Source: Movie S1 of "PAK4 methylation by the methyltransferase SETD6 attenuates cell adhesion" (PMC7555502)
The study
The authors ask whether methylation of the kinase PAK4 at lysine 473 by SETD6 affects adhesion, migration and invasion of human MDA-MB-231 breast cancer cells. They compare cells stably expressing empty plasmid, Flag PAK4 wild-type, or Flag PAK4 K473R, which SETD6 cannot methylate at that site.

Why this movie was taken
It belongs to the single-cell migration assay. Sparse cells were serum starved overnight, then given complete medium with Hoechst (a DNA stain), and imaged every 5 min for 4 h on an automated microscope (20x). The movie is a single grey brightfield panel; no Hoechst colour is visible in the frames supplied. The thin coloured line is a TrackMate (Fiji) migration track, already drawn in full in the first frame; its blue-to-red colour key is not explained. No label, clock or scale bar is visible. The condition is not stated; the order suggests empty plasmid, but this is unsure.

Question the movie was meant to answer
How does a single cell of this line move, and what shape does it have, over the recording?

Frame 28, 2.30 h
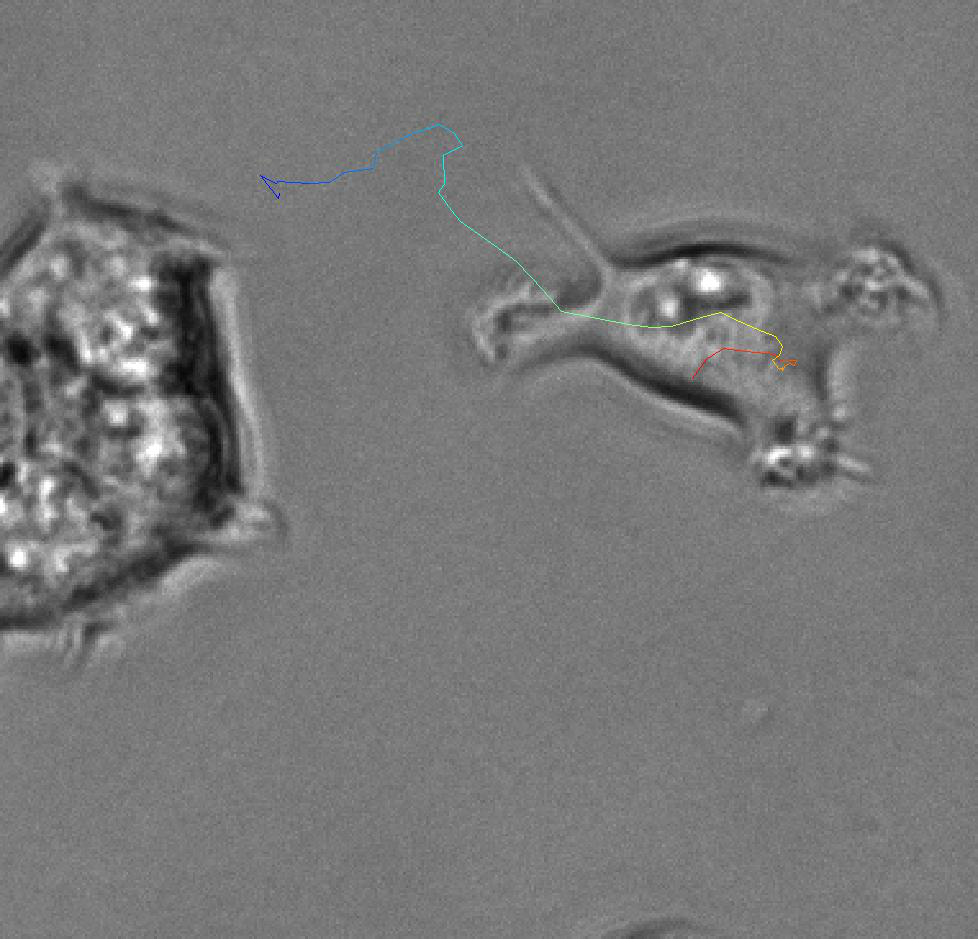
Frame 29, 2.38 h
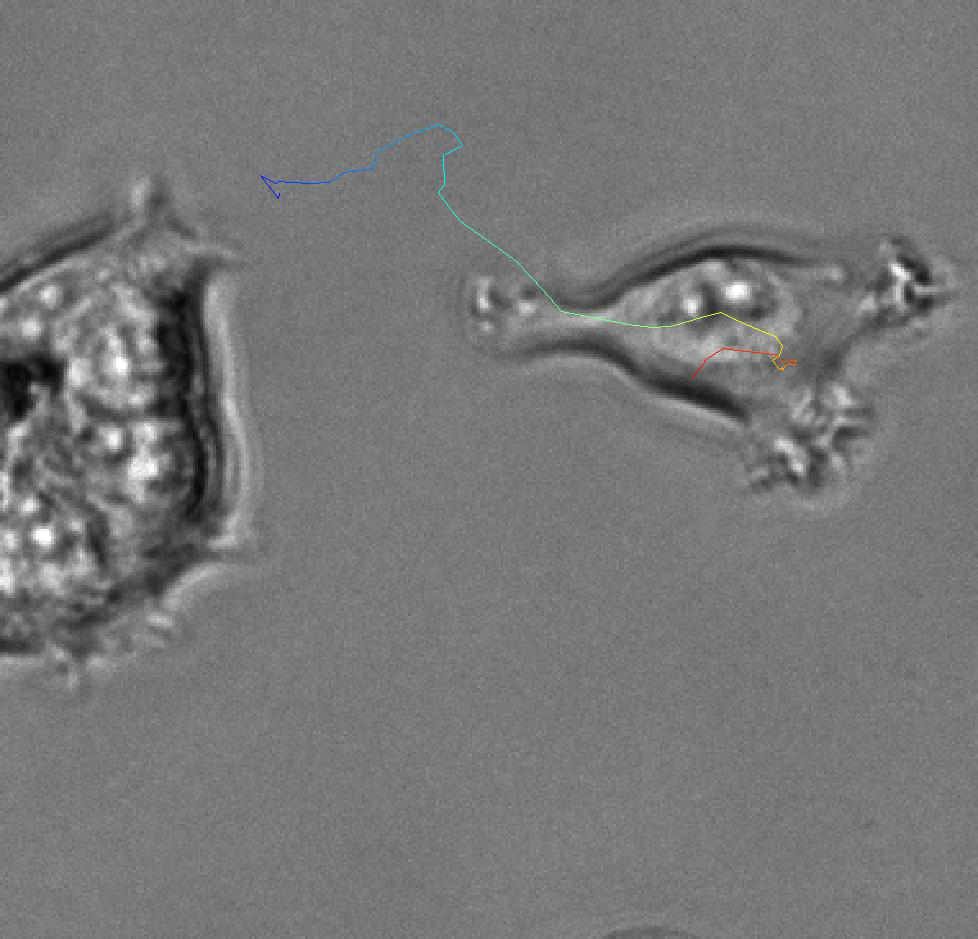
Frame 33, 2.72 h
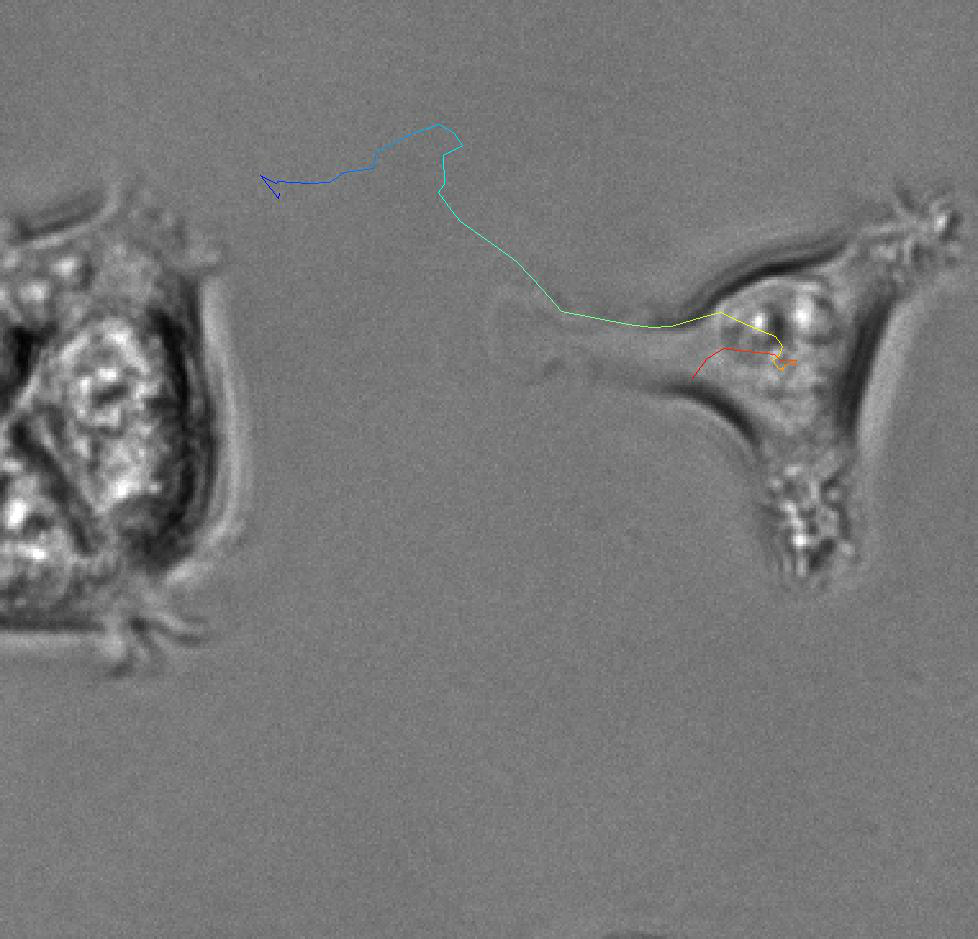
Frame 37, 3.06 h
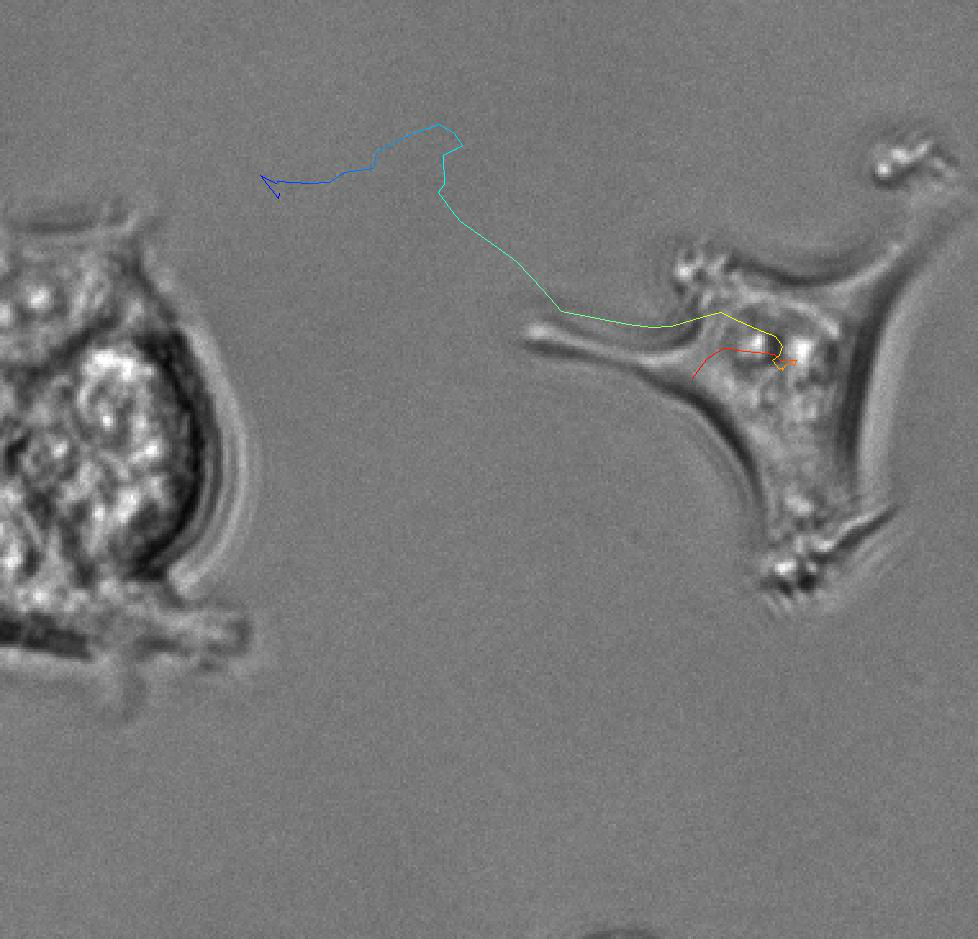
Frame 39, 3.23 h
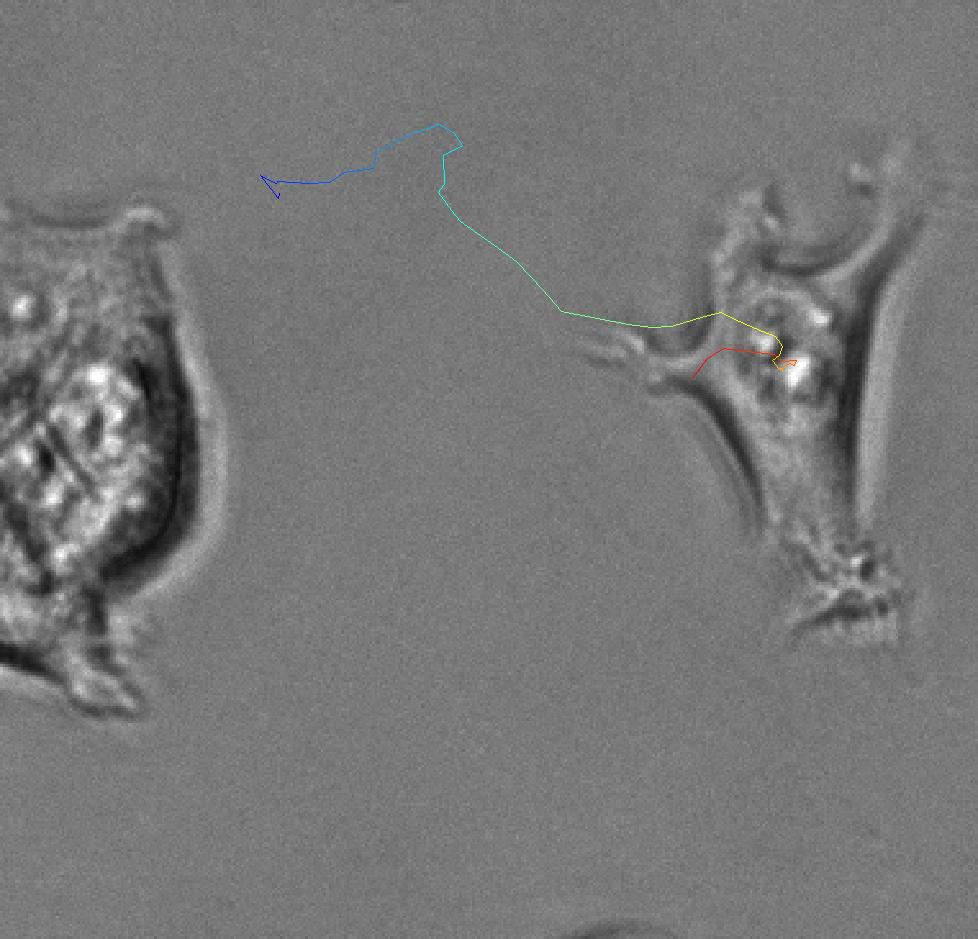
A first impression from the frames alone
The rear process keeps returning to nearly the same patch of substrate. Seen: the process erupts at 2.21 h, sheets out by 2.64-2.72 h, is a ruffled knob at 2.81-2.89 h, re-grows by 3.32-3.40 h after shortening at 3.23 h, and broadens again at 3.74-4.00 h. By eye, its outer limit is nearly the same place each time. The body lay there around 1.8-2.0 h, and the drawn nuclear track passes just in front of it. The earlier notes treat these as separate protrusions and do not mention the shared stopping place. Known: crawling cells leave matrix, integrin-rich remnants and retraction fibres, and some cell types re-enter ground they have already modified. Inference: the cell may be probing its own footprint, so that external memory helps trigger the 3.74 h reversal. Simpler alternative: one adhesion persists at the tip for much of the time while only its ruffle cycles. The shortening at 3.23 h followed by return argues weakly against that.

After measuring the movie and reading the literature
Cell arm shortens, then regrows to same spot
In one crawling breast cancer cell, the rear arm partly pulled in three times and each time grew back to nearly the same spot on the dish, but nothing shows that the cell was following its old trail, and the cause is untested.

The rear arm of this one cell keeps coming back. In dish coordinates its outer limit is x = 464, 454 and 480 px in frames 27-28, 35 and 42, and 453 px in frame 48, when it was still advancing. Between visits the tip pulled in by about 65-130 px. So 3 of 3 shortenings were followed by a return, 2 of them with a measured stopping point. A tip that stays put is ruled out, but a stump on the same line always remained. The four limits scatter by 15.6 px on the dish and 51.5 px relative to the body, the tightest of 24 pairings. Without the unfinished last visit it is the tightest of only 6, so the dish-fixed reading is suggestive, not firm. Drift checks found no shift, with weak landmarks.

The cause is untested: no adhesion or matrix marker exists. What can be measured does not favour footprint memory. The limits lie 46-73 px inside ground already covered, not at its border. Regrowth is enriched on ground vacated a moment ago, as any stump would give, but ground empty for eight frames or more is favoured in only 8 of 33 frames in the main movie. Movie 1 alone has a pooled excess (16.4% against 10.1%), in 14 of 31 frames. The late turn coincides with collapse of the other two arms.

A simpler picture comes from movie 6, where an arm retracts, leaves a thin fibre and regrows along its line to nearly the same end while the body moves over 100 px. Movie 1 shows a weaker return. It is not a rule: movie 5's arm mostly advances, two movies have round cells, and over 21 linked pairs the dish distance (median 120 px) is no smaller than the cell-frame one (104 px).

I favour re-spreading from a persistent stump toward a recent adhesion or fibre (about 45%), over an intrinsic cycle of a length-limited arm (35%) and long-lived footprint memory (10%). Against my choice, no fibre was detected at the patch in any of the three shortened states, and a fibre that was visible was not re-used.

The source paper reports nuclear tracks, speed and morphology only. The nearest paper opened shows footprint memory in whole MDCK, Caco2 and RPE1 cells. The observation stands for this cell; the memory interpretation is not supported.

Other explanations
1) Nearly parked body plus an arm of limited length and an intrinsic protrusion-retraction cycle, about 35%: FOR: roughly regular 35 min spacing (3 intervals, the last incomplete); body moves little between frames 35 and 42; such cycles driven by Rho GTPases are the subject of PMC10724141 and PMC8942371 (abstracts only). AGAINST: tip-to-body length ranges 260-340 px while the dish position is tighter, n=4. 2) Long-lived footprint read by the cell (the first reader's idea), about 10%: FOR: tips always lie on visited ground; published in other cells; in movie 1 pooled growth on ground vacated 8 frames or more is 16.4% versus 10.1% of the band. AGAINST: most ground behind the cell was visited, so this is expected; limits are well inside the footprint; long-vacated ground (8 frames or more) is favoured in only 8/33 frames in the main movie, 14/31 in movie 1, 4/21 in movie 5, 6/34 in movie 6; at 4 frames 18/36, 17/36, 7/21, 18/36. 3) Drift, overlay or segmentation artefact, about 5%. About 5% for something else. The late reversal could equally follow collapse of the other two arms in frames 43-47; not separable with one event.

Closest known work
Nearest paper opened: PMC8257581 (passages read). MDCK, Caco2 and, more mildly, RPE1 cells leave footprints, are attracted to visited ground and reverse at its edge; MDCK footprints contain fibronectin and laminin. Same: return to visited ground. Different: whole-cell paths over many hours, conditioned-substrate tests, reversal at the edge; here one arm of one MDA-MB-231 cell, minutes, inside the footprint, no conditioning test. Left as new: only the description of one arm re-reaching one dish site on a 35 min rhythm. Not opened, abstracts only: PMC10431708 (fibroblast-made membrane tracks guide cancer cells), PMC7614879 (retraction fibres keep a memory of interphase shape through mitosis and respreading), PMC10724141 and PMC8942371 (protrusion-retraction cycles). My searches covered titles and abstracts only.

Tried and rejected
Footprint-edge stopping: rejected, limits lie 46-73 px inside. Preference for ground vacated 8 frames or more: not found in the main movie (13.6% versus 18.2%); the same measurement detects lag-1 enrichment in all four movies. Visited-ground enrichment over all frames: not accepted as memory, since regrowth from the same stump gives it. Automatic tip tracking missed the rear process and mixed some arms; its overall result went against a dish-frame rule (120 versus 104 px). Movie 5 was cut at frame 33 because segmentation jumped to a neighbour. First masks merged cell and clump and were replaced. Residual material at the empty patch: none detected in the main movie; in movie 6 only frame 16 stood out (6.02 versus about 3.7, and it may be regrowth), so fibre re-use there rests on sight. Nothing further could be run within the call limit.

